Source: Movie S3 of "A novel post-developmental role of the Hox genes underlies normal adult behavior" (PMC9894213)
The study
The authors lower the Hox gene Ultrabithorax (Ubx) only after development, in chosen neurons of adult Drosophila, and test whether this matters for adult behaviour, including flight, and for neural activity. RNAi is held off by temperature-sensitive Gal80 at 18°C and switched on by moving flies to 30°C at eclosion.

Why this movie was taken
It is the knockdown member of a pair; Movie S2 is the normal fly. Ubx RNAi is driven in dopaminergic neurons (TH-Gal4), not in the muscle. The muscles express the calcium sensor GCaMP6m through a separate system (Mef2-LexA); green is brighter when calcium rises, and is used as a readout of muscle activity. The view is fluorescence imaging of the thorax, aimed at the dorsal longitudinal flight muscles, in a single panel, recorded during what the caption calls sustained flight. No clock, scale bar or labels are visible in the frames supplied; frame interval and scale are not given. Many frames in the file are repeats.

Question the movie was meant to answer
What does the calcium signal in the flight muscles do over time in a fly with adult Ubx knockdown in dopaminergic neurons?

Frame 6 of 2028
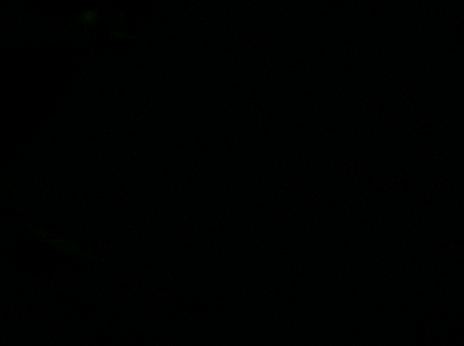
The dorsal longitudinal muscles are the large fibres that run along the thorax and power the wing downstroke. They are asynchronous: in flying *Drosophila*, their motor neurons fire only a few times per second while the wings beat at about 200 Hz. Each spike releases calcium that keeps the myofibrils primed, and stretch from the opposing dorsoventral muscles triggers the individual contractions. Muscle calcium therefore follows motor drive rather than single wingbeats, and GCaMP6m, which decays slowly, should smooth it further.

In this fly the RNAi lowers Ubx in dopaminergic neurons from eclosion, leaving the muscle itself untargeted. Those neurons lie upstream of or modulate the flight circuit, so a muscle defect here would probably reflect weaker or poorly maintained neural drive. The test is whether calcium rises and stays high during flight.

At this moment the muscles report very little calcium. No fibres stand out in the thorax, and only two faint patches on one side exceed background; these could be weak GCaMP6m signal or cuticle autofluorescence. The simplest reading is a muscle at rest before motor drive arrives, but one frame cannot exclude excitation light that is not yet on, nor show whether the fly is already flying.

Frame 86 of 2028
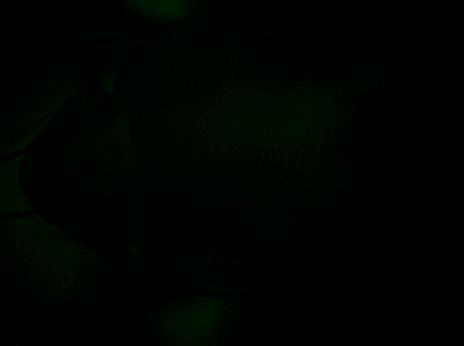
The flight muscles fire a full bout, lose it, and start a second that collapses at once. By frame 13 calcium is high on both sides of the midline and equally in the bands along the thorax margins, probably dorsoventral muscle, so both antagonistic power muscle groups are driven together, as flight requires. The signal holds to 33, halves by 37, is nearly gone by 46 and undetectable by 59. Spiking probably slowed or stopped, letting calcium be pumped back into the sarcoplasmic reticulum.

At 65 both muscle groups rise again at about half that strength, but the rise has largely faded by 69. What follows is different: by 77 longitudinal fibres on one side light up while their counterparts and the margins are fading, and this too is almost gone at 86. Each dorsal longitudinal motor neuron serves its own fibre or fibres, so drive has probably narrowed to a few motor units. The bright patches now flanking the thorax may be leg muscles, since Mef2 is expressed broadly.

The muscle can clearly raise calcium, so poorly maintained drive is plausible, but the fly may simply have paused, and wingbeats are not visible.

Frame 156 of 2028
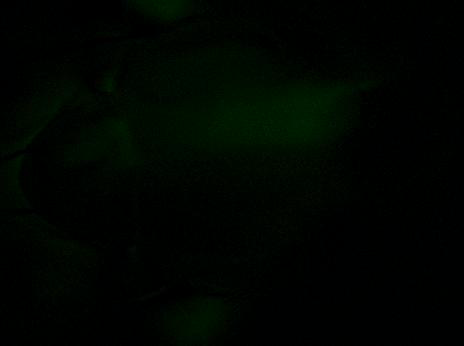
The dorsal longitudinal muscles go almost silent, give one weak one-sided response, and respond again on the same side at the end of the interval. At frame 105 fibres on the side active at 77 rise briefly and are gone by 113. At 156 to 157 the same fibres rise more strongly while their counterparts stay near background. The margin bands reach less than half the fibres' brightness both times, about what scattered light would give, so motor drive probably reaches only some longitudinal units and not the dorsoventral muscle.

The silence between these responses is probably real. The probable abdomen behind the thorax glows clearly at 125 and 141 while the fibres stay dark, so light was reaching the fly. From 113 to 150 the thorax is even darker than it is later at rest, while the space around it is little changed. Calcium may be pumped below its usual resting level after a strong bout, though bleaching or a change in posture could also do this.

The flanking patches, probably leg muscle, light together with the fibres at 157, so this response may belong to a wider movement rather than flight. In the companion normal fly, flight-muscle calcium stays high throughout a file of the same length, with no such gaps.

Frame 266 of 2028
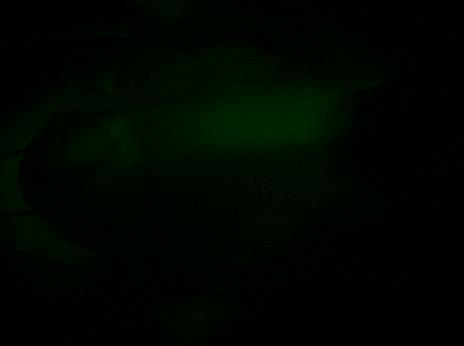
The flight muscles again work in short responses, and the same one-sided set of dorsal longitudinal fibres carries the calcium. The rise at 157 has mostly fallen by 165, recovers by 173 and is gone soon after 181, so it is at least two responses rather than one hold. The fibres then stay at rest for about 80 frames and by 266 are somewhat brighter than before. Their counterparts barely respond, and the margin bands follow only weakly, which suits drive to a subset of longitudinal units.

The flanking patches, probably leg muscle, light with the fibres from 157 to 177 but are much dimmer than that at 266, although the flight fibres are brighter. A change in illumination would not push them in opposite directions, so the rise at 266 is good evidence for renewed calcium entry.

The silence from 193 to 257 is probably real: the probable abdomen glows at several points in it and a faint resting haze persists over the thorax. In steady flight all five dorsal longitudinal motor neurons of a fly fire at the same rate (PMC10232364), so activity this one-sided does not look like sustained flight.

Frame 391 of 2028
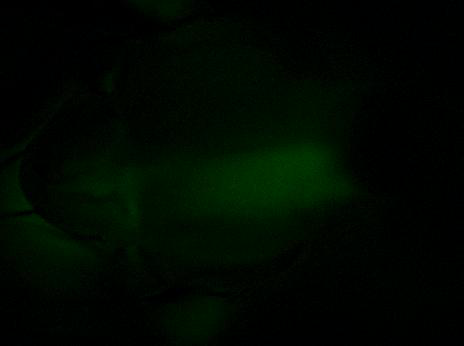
The dorsal longitudinal muscles now respond on alternate sides of the thorax. The fibres active at 266 fall to background by 277. Their counterparts across the midline rise at 345 to 349 and fade, the first side responds weakly at 357 and strongly at 373, and the other side returns most strongly at 391. The thorax outline has not moved, so this is a switch in which fibres are active. Both sides have working muscle and sensor, but receive motor drive at different times. In intact flies left and right power muscles can be driven unequally during steering (PMC5263198), but here the partner side is nearly silent each time, which fits isolated firing better than steering on top of steady flight.

The margin bands stay well below the active fibres in every response, so dorsoventral muscle is probably not recruited. At 285 and 309 the probable abdomen glows while the flight fibres stay dark, so that silence looks real.

The probable leg muscles light together with the fibres at 373 and 391 but not at 349 or 357. The fibre responses are therefore not just shared illumination, though some may accompany a leg movement.

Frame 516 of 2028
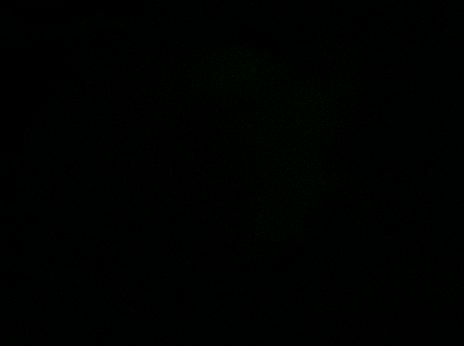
The dorsal longitudinal muscles finish a run of short responses with both sides active together, then enter the longest quiet stretch so far. The fibres lit at 391 have nearly cleared by 401 and respond weakly again at 405. At 413 the opposite fibres, silent until then, become the brightest, and the first side rises with them. Its calcium had already fallen, so this is fresh drive to both sides rather than the remainder of the earlier response. Both have cleared by 421. The margin bands stay below half the fibres' brightness, so dorsoventral muscle probably takes no full part.

The motor neurons of these muscles fire in staggered order during flight (PMC10232364), but there each keeps firing; here single responses are followed by nothing. From 421 to 516 the fibres stay at their resting haze. At 449 a patch along one thorax margin, perhaps another muscle, brightens, and the probable abdomen glows at 481 and 505, so light was reaching the fly and the silence is real. The abdomen's activity also argues against a wholly inactive fly. Drive clearly reaches both sides but is not maintained.

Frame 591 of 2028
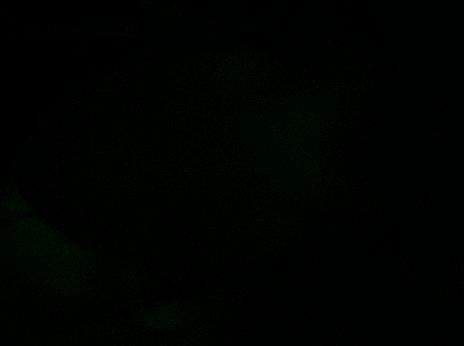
The dorsal longitudinal muscles break their quiet stretch with two clusters of responses, each growing from one side to both. At 521 to 525 fibres on one side light strongly, and at 533 the fibres across the midline join them; all are near background by 541. At 569 the second side responds alone, strengthens at 577, and by 585 both sides are equally bright, the strongest longitudinal signal since the first bout. It has halved by 589 and is almost gone at 591.

Recruitment therefore builds up, yet does not become the full bout seen at the start: the margin bands, probably dorsoventral muscle, reach only about a third of the fibres' brightness, as scattered light could give. Without both antagonists the stretch-driven wingbeat cannot be expected to run, so these may be failed starts or a movement other than flight; that is a guess.

The rounded lobe behind the fibres, set off by a groove and bristle-like lines, resembles the scutellum, so the tissue glowing beyond it is probably abdomen. That tissue glows at 553 and 591 while the fibres are dark or nearly so, so the silences are real. The muscle responds strongly, which points to intermittent drive rather than exhausted fibres.

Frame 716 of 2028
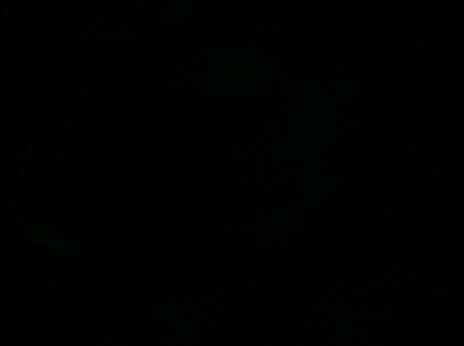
The dorsal longitudinal muscles stay quiet for more than 100 frames, then give one strong, isolated response. After 593 no fibre rises above the resting haze until 705, when the fibres on one side light about as brightly as any one-sided response so far. By 709 that side has halved and a weaker glow has appeared across the midline; both have cleared by 716. The margin bands stay well below the fibres, so drive probably reached longitudinal units only, and was not repeated before calcium was pumped back into the sarcoplasmic reticulum.

The probable leg muscles and abdomen light at the same moment, which suggests a brief whole-body movement rather than flight.

During the quiet stretch the abdomen behaves independently: it glows from about 615 to 650, then shrinks to a thin streak, while a faint haze over the thorax persists. Light was therefore reaching the fly, and the flight-muscle silence is real. If the abdomen is moving or its muscle is active, the fly is not generally inactive, but the frames cannot show whether its wings are beating. A pause in flight and failed drive remain equally open.

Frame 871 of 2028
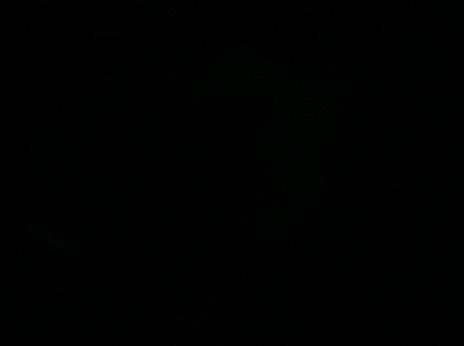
The dorsal longitudinal muscles are silent: no fibre rises clearly above background from 716 to 871, so the isolated response at 705 led to nothing and this is now the longest quiet stretch. The faint haze over the thorax varies slightly but never resolves into fibres, so I would not read it as renewed drive.

Other tissue still changes. A flanking patch, probably leg muscle, brightens at 742 and is back to a trace by 768. The probable abdomen glows as a broad crescent at 789 and more weakly at 845. These could be muscle calcium or movement, but they show that light was reaching the fly, so the flight-muscle silence at those moments is real.

Asynchronous muscle needs calcium to stay responsive to stretch, so powered wingbeats should fail without repeated motor spikes. Either flight has lapsed, despite the caption, or calcium is below what this exposure detects. A long loss of motor drive is the likelier reading, and the companion normal fly, whose flight muscles stay bright throughout, shows no comparable gap. Why the drive is missing is not visible here.

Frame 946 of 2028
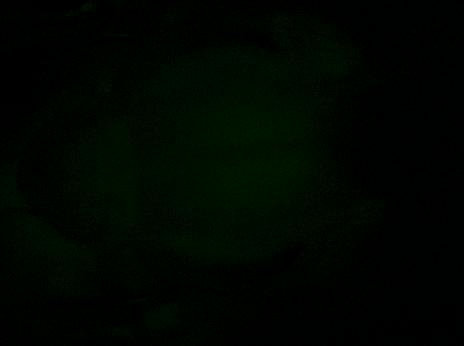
The flight muscles end their long silence in steps, leading to the first full bout since the start. At 877 the dorsal longitudinal fibres on both sides light moderately, together with small patches at the front corners of the thorax, and have almost cleared by 885. From 889 to 901 a compact glow then travels forward along one fibre's lane to its front end, keeping to the width of that fibre. This fits a wave of calcium passing along a single longitudinal fibre, rather than the even rise expected when a motor spike excites the whole fibre; tissue moving beneath is less likely. At 905 a fibre across the midline responds weakly.

By 925 everything changes: fibres on both sides and the bands along both margins, probably dorsoventral muscle, are equally bright. Only such responses bring in the margins fully, so this looks like both power muscle groups driven together, as at a flight start. Calcium declines slightly to 941, has lost most of its strength by 946, and is nearly gone by 949, so spiking probably stopped abruptly.

The probable abdomen glows through the bout and lasts beyond it, so lost light does not explain the fall. The muscles and their drive therefore still work after the long quiet, but the bout is brief.

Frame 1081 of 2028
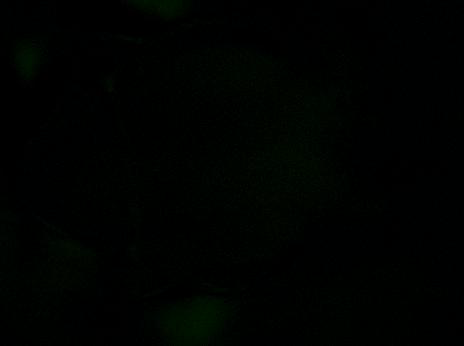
The flight muscles go completely dark after the bout and then return only as separate longitudinal responses on alternating sides. From 953 to 1004 the whole thorax is darker than at rest earlier, darker even than the space around it, while small patches beside and behind it still glow early on. Light was therefore present, and muscle calcium may have been pumped below its resting level after strong activity, although bleaching or posture could contribute.

At 1009 to 1013 fibres on one side rise up to a sharp edge near the midline while their counterparts stay dark, and they fade by 1017. At 1021 the same side responds more strongly and the other side joins it at a lower level; both are gone by 1036. At 1073 the opposite fibres respond alone, leaving a weak trace at 1081. The margin bands stay far below the fibres, so only some longitudinal units are probably driven. The scutellum glows mainly on the active side, so much of its light probably scatters from the fibres.

The probable leg muscles light with most of these responses and stay bright at 1033 and 1081 as the fibres fade. The responses may thus belong to brief body movements without flight, so a pause in flight remains possible.

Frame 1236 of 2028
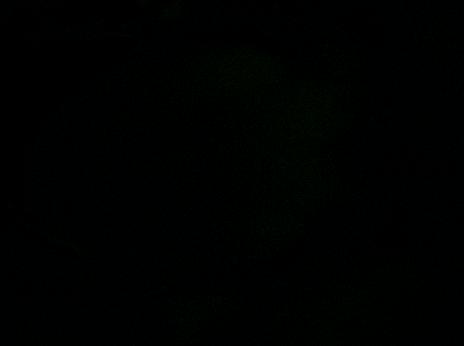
The dorsal longitudinal muscles show no whole-fibre response in this interval, but calcium appears to travel along one of them. The weak remainder at 1081 and the probable leg signal are gone by 1085. At 1121 the probable abdomen glows as a crescent while the fibres stay dark, so light was reaching the fly and the silence is real.

From 1169 a compact patch appears at the scutellum, where the rear end of a longitudinal fibre lies, and moves steadily forward. It keeps a constant width, about that of one fibre, crosses more than half the length of the thorax, and fades near the front third by about 1201. A wave of calcium released from the sarcoplasmic reticulum, each stretch of fibre triggering the next, would look like this. A motor spike should instead raise calcium along the fibre almost at once, since its nerve endings are spread along it, so this event is probably local release in an undriven fibre. A moving object outside the muscle would be less likely to follow one fibre's lane, but cannot be excluded.

Such a wave, involving one fibre, would not power flight. Motor drive to the longitudinal muscles seems absent or very sparse.

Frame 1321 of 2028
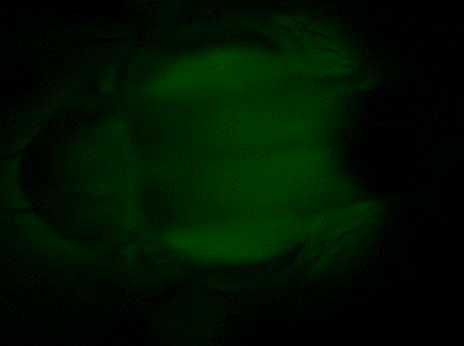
The flight muscles pass from near silence through two incomplete responses to a second full bout since the long quiet. At 1241 the dorsal longitudinal fibres on both sides rise together. One side clears by 1249, while on the other the glow shrinks toward the front end of the fibre, ends there by 1257 and is gone by 1264. The trailing part may be another calcium wave running forward along one fibre, as at 1173 to 1197.

After quiet from 1265 to 1305, both sides light strongly at 1309 but the margin bands, probably dorsoventral muscle, only weakly. This fades to a trace by 1317. By 1321 the fibres and both margin bands are equally bright. The longitudinal muscles thus fire once on their own before both power muscle groups are driven together, about twelve frames later.

Giant-fibre escape in other flies also excites both sides at once, so an attempted start at 1309 followed by a fuller one is a reasonable guess. The repeated rise from near background shows that two separate volleys of drive were needed. The scutellum brightens too, probably with scattered light. The muscles clearly remain excitable; whether this drive persists is not yet visible.

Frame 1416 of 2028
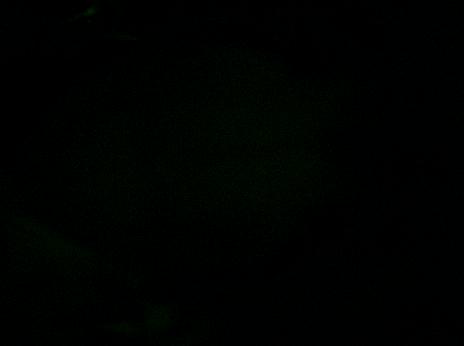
The flight muscles now sustain a bout, with calcium well above background in every sampled frame from 1321 to 1405, the longest hold so far. Asynchronous muscle needs only sparse, repeated spikes to keep calcium up, so motor drive probably continued through this period, which fits a spell of real flight. This fly can therefore hold its power muscles active for a while, though far more briefly than the companion normal fly.

The hold weakens unevenly. The margin bands, probably dorsoventral muscle, start as bright as the longitudinal fibres, fall to well under them by 1381, then partly recover by 1389 before fading again. One margin falls further than the other. The longitudinal fibres lose only about a quarter of their signal and stay similar on both sides. Bleaching or dimmer illumination could not produce a fall and recovery in one group alone, so drive to the two muscle groups is probably changing separately.

All groups fall from 1409, the margins fastest, and by 1416 only a weak bilateral remnant of the longitudinal fibres is left, suggesting that spiking stopped. Faint patches beside and behind the thorax show that light remained. Their positions suggest moved legs, abdomen or wings, perhaps as flight ended.

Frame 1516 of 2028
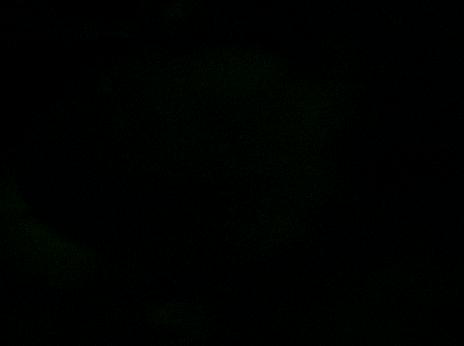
The dorsal longitudinal muscles fall silent after their longest bout and do not restart: the last bilateral trace at 1416 is gone by about 1429, and no fibre rises clearly through 1516. Motor spiking has probably stopped or become too sparse to replace the calcium being pumped away, which fits the end of a flight spell.

Small patches beside and behind the thorax persist through 1449, so the early silence is real. From about 1433 to 1485 the thorax is darker than at rest before the bout, and its faint haze then returns gradually by 1516. The same deep darkness followed the broad bout at 925, so it seems tied to preceding activity rather than to chance loss of light; calcium pumped below its resting level would fit, though bleached sensor recovering could look alike.

By 1499 tissue behind the scutellum, probably abdomen, glows as a sharp crescent, then weakens by 1516. The fibres stay dark, so abdominal muscle calcium or movement could explain the glow. The scutellum itself is dark against it, supporting the idea that its earlier brightness was light scattered from active flight muscle. The haze at the thorax margins at 1499 and 1516 is resting signal returning, not renewed drive.

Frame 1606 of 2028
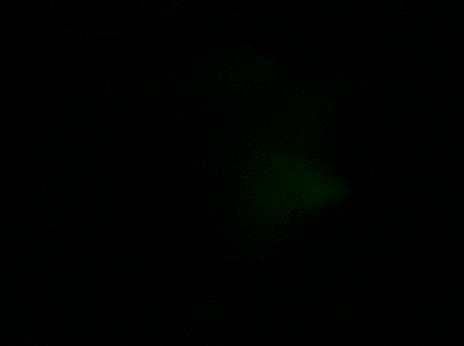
The dorsal longitudinal muscles restart with two short responses and then a local one. At 1521 fibres on one side rise clearly, while their counterparts stay near background. The signal retreats toward the front end of the fibres by 1529 and has faded by 1533. At 1541 the same side rises again, more strongly, and the fibres across the midline join it at a lower level; a diffuse remnant at 1545 is gone by 1561. The margin bands stay below half the fibres' brightness, so dorsoventral muscle is probably not recruited and this does not look like a return to flight. The probable leg muscles light with both responses, which suggests brief body movements.

After quiet from 1561 to 1601, a compact patch lights by 1606 at the front end of the fibres on the other side, tapering forward and fading rearward. It keeps to one fibre's lane, so local calcium entry or release at the front of a single longitudinal fibre fits it best.

Strength is not the problem, since the fibres at 1541 are bright. What is missing is repetition: each rise is cleared before the next arrives, unlike the hold from 1321 to 1405.

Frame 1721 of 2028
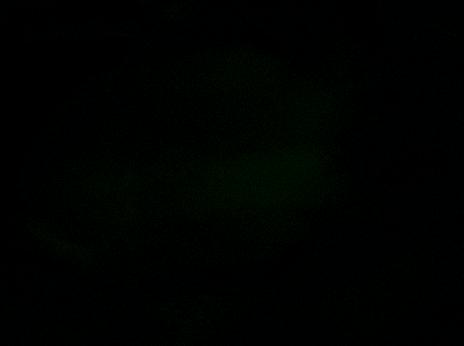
The dorsal longitudinal muscles clear a local calcium signal, stay quiet, then respond on one side only. The compact patch at 1606 lengthens rearward along its fibre lane by 1609 to 1613 as it dims, and is gone by 1625. This spread from the front end fits a calcium wave running rearward within one fibre better than a separate vertical muscle.

No fibre stands out from 1625 through 1701, so motor spikes are probably absent or too sparse to rebuild calcium. At 1663 the probable abdomen glows briefly as a crescent while the fibres stay dark. Light was therefore reaching the fly, and the silence at that moment is real.

At 1705 a whole longitudinal fibre lane lights on the side of the 1606 patch, with the probable leg muscles. It dips by 1709, rises again at 1713 to 1717 after the leg signal has faded, and is falling by 1721, when only a faint lengthwise band is left. Two drives in quick succession are the simplest reading. The second shows that flight fibres can respond without the legs. The fibres across the midline and the margin bands barely change, so this is partial drive, not resumed flight.

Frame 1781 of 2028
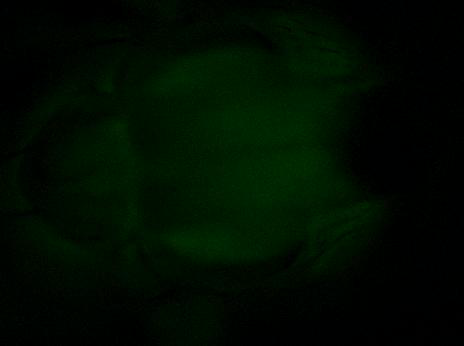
The flight muscles enter a third broad bout, resembling those at 925 and 1321, and this one is partly maintained. The one-sided response before it was still fading at 1721. By 1725 the dorsal longitudinal fibres on both sides and the margin bands, probably dorsoventral muscle, have risen together, and by 1729 all are at their brightest, so motor drive probably reached both power muscle groups close together, as at a flight start.

Calcium falls quickly by 1741, then declines more slowly and remains well above background at 1781. After 941 a similar signal almost vanished within eight frames, so slow sensor decay alone cannot hold it this long; a strong opening burst followed by sparser spikes fits better. The margins keep pace with the longitudinal fibres, unlike the later part of the 1321 bout, so both groups probably kept being driven. The side active at 1705 to 1721 stays very slightly brighter, suggesting little unevenness.

The scutellum and probable leg tissue dim less than the flight muscles, so weaker illumination does not explain the whole decline. The companion normal fly shows no comparable decline while its flight muscles are active, so the fading is unlike that one normal example.

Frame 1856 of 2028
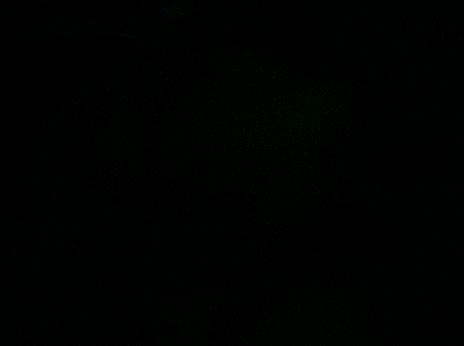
The third bout ends abruptly, and then only one set of flight muscle fibres responds again. All power muscles fall from a bilateral signal at 1781 to a bare trace at 1793, the margins fastest, so motor spiking has probably stopped and calcium is being pumped away. Small patches beside the thorax still glow at 1793, so light reached the fly. From 1806 to 1837 the thorax is darker than at rest before the bout, while the space around it is not. The same happened after the bouts at 925 and 1321, so this probably follows from the activity itself, perhaps calcium pumped below rest, rather than from lost excitation.

From 1841 longitudinal fibres on one side rise, opposite those active at 1705 to 1721. They peak at 1849 and are nearly dark again by 1856. The flanking patches, probably legs, light at 1841 and 1845 but are dark at 1849 when the fibres are brightest, so the fibre signal is not shared illumination. The opposite fibres and the margins stay low, which points to drive to only some longitudinal units.

The ending resembles 1416: a broad bout gives way to sparse activity, whether through failing drive or a voluntary stop.

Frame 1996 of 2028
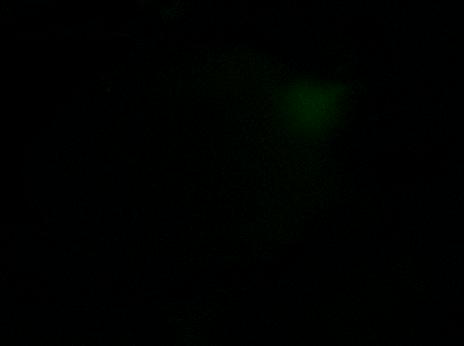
The dorsal longitudinal muscles stay quiet for most of this interval, then one small region responds. The weak remainder at 1856 is gone by about 1865, and no fibre stands out through 1989. Motor spikes are probably absent or too sparse to rebuild calcium. The resting haze over the thorax climbs back by about 1910 to its level before the last bout and then holds, and the probable abdomen glows briefly early on, so light was reaching the fly and the silence is real.

By 1996 a compact patch brightens near the front of the thorax, while the surrounding haze and tissue beside the thorax barely change. That argues against brighter excitation and for local calcium entry or release. It lies at the front end of the lane active at 1841 to 1849, and tapers as at 1606, so the front end of one longitudinal fibre is the likely site; a more vertical muscle or passing tissue remains possible.

A local signal in perhaps one fibre is not resumed flight. By this point the companion normal fly's flight muscles have been bright throughout, whereas here they are mostly at rest.

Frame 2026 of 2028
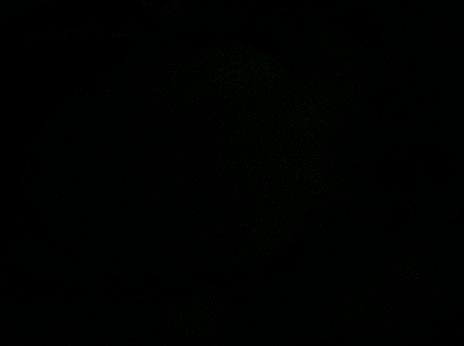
The flight muscles end the recording quiet, after one last local signal that travels as it fades. The compact patch at 1996 grows at 2001, extends rearward over the front half of the fibre lane by 2005, and by 2009 to 2013 only a weak glow is left, strongest toward the rear, before nothing stands out from 2016. An ordinary motor-driven response lights the whole fibre and dims in place. This one runs from the front end backward, mainly within one lane, so a calcium wave within a longitudinal fibre fits well, with some light from a neighbour by 2005. A leg or other tissue passing is less likely.

Over the whole movie this fly's power muscles are active together only in separate bouts: two near the start, then at 925, 1321 and 1725. Between them come longitudinal responses, often one-sided, and long silences. The companion normal fly, once its flight muscles rise in the first 25 frames, keeps calcium high to the end. The strong rises here argue against inexcitable muscle and fit motor drive that starts but is not maintained. Altered dopaminergic modulation after Ubx loss is a plausible cause, but these are single flies, wingbeats are not visible, and voluntary pauses remain possible.

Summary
The dorsal longitudinal muscles power the wing downstroke. In flying *Drosophila*, sparse motor spikes keep their calcium high enough for stretch to trigger each contraction, so GCaMP6m reports motor drive rather than wingbeats. Here Ubx is lowered in dopaminergic neurons, which influence how long adult flies fly (PMC6110513); the muscle is not targeted.

Calcium rose in all power muscles at frames 13–37 and briefly at 65. Then came short longitudinal responses, many one-sided: 77, 105, 157–177, 265–269, alternating sides at 349–393, both sides at 413, and clusters at 521–533 and 569–589. Silence from 593 was broken by 705 and 877. Full bouts followed at 925–941, 1321–1405 (the longest) and 1725–1781, with partial responses between them (1009–1021, 1073, 1241, 1309, 1521, 1541, 1705–1717) and one at 1841–1849. The muscles ended quiet. Intermittent motor drive is the likeliest explanation.

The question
Flight-muscle calcium is intermittent: it rises strongly but falls back to near background, with long quiet stretches. All power muscles are bright together in about a tenth of sampled frames, and longitudinal fibres clearly raised in about a quarter. In the companion normal fly (Movie S2), calcium rises within 25 frames and stays high to the end. The knockdown fly can therefore start its flight muscles but does not hold them active. Most silences are real, because abdomen or leg tissue glows while the fibres are dark. Wingbeats are not visible, frame timing is unknown, and one fly of each kind cannot prove that Ubx loss is the cause.

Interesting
1. Two kinds of response occur. In full bouts the margin bands, probably dorsoventral muscle, start as bright as the longitudinal fibres; in the others they reach less than half where the fibres are strongly lit. At 1309 longitudinal fibres fire without them, and 12 frames later both groups are active. The fly may often drive the downstroke muscles without engaging the full flight motor. Confidence is good for the two kinds, moderate for muscle identity. Group-specific GCaMP with wing tracking would test it.

2. Compact glows travel along single fibre lanes: forward at 889–901 and 1169–1197, rearward at 1605–1613 and 1997–2013. These are probably calcium waves within undriven fibres rather than motor spikes. Confidence is moderate. Faster imaging with motor neurons silenced would show whether they persist without drive.

3. After the full bouts at the start and at 925, 1321 and 1725 the thorax falls below its resting glow for tens of frames while its surroundings do not change. Calcium may be pumped below rest after strong activity, but bleaching or posture could contribute. Confidence is low to moderate. A calcium-insensitive reference fluorophore would separate these.

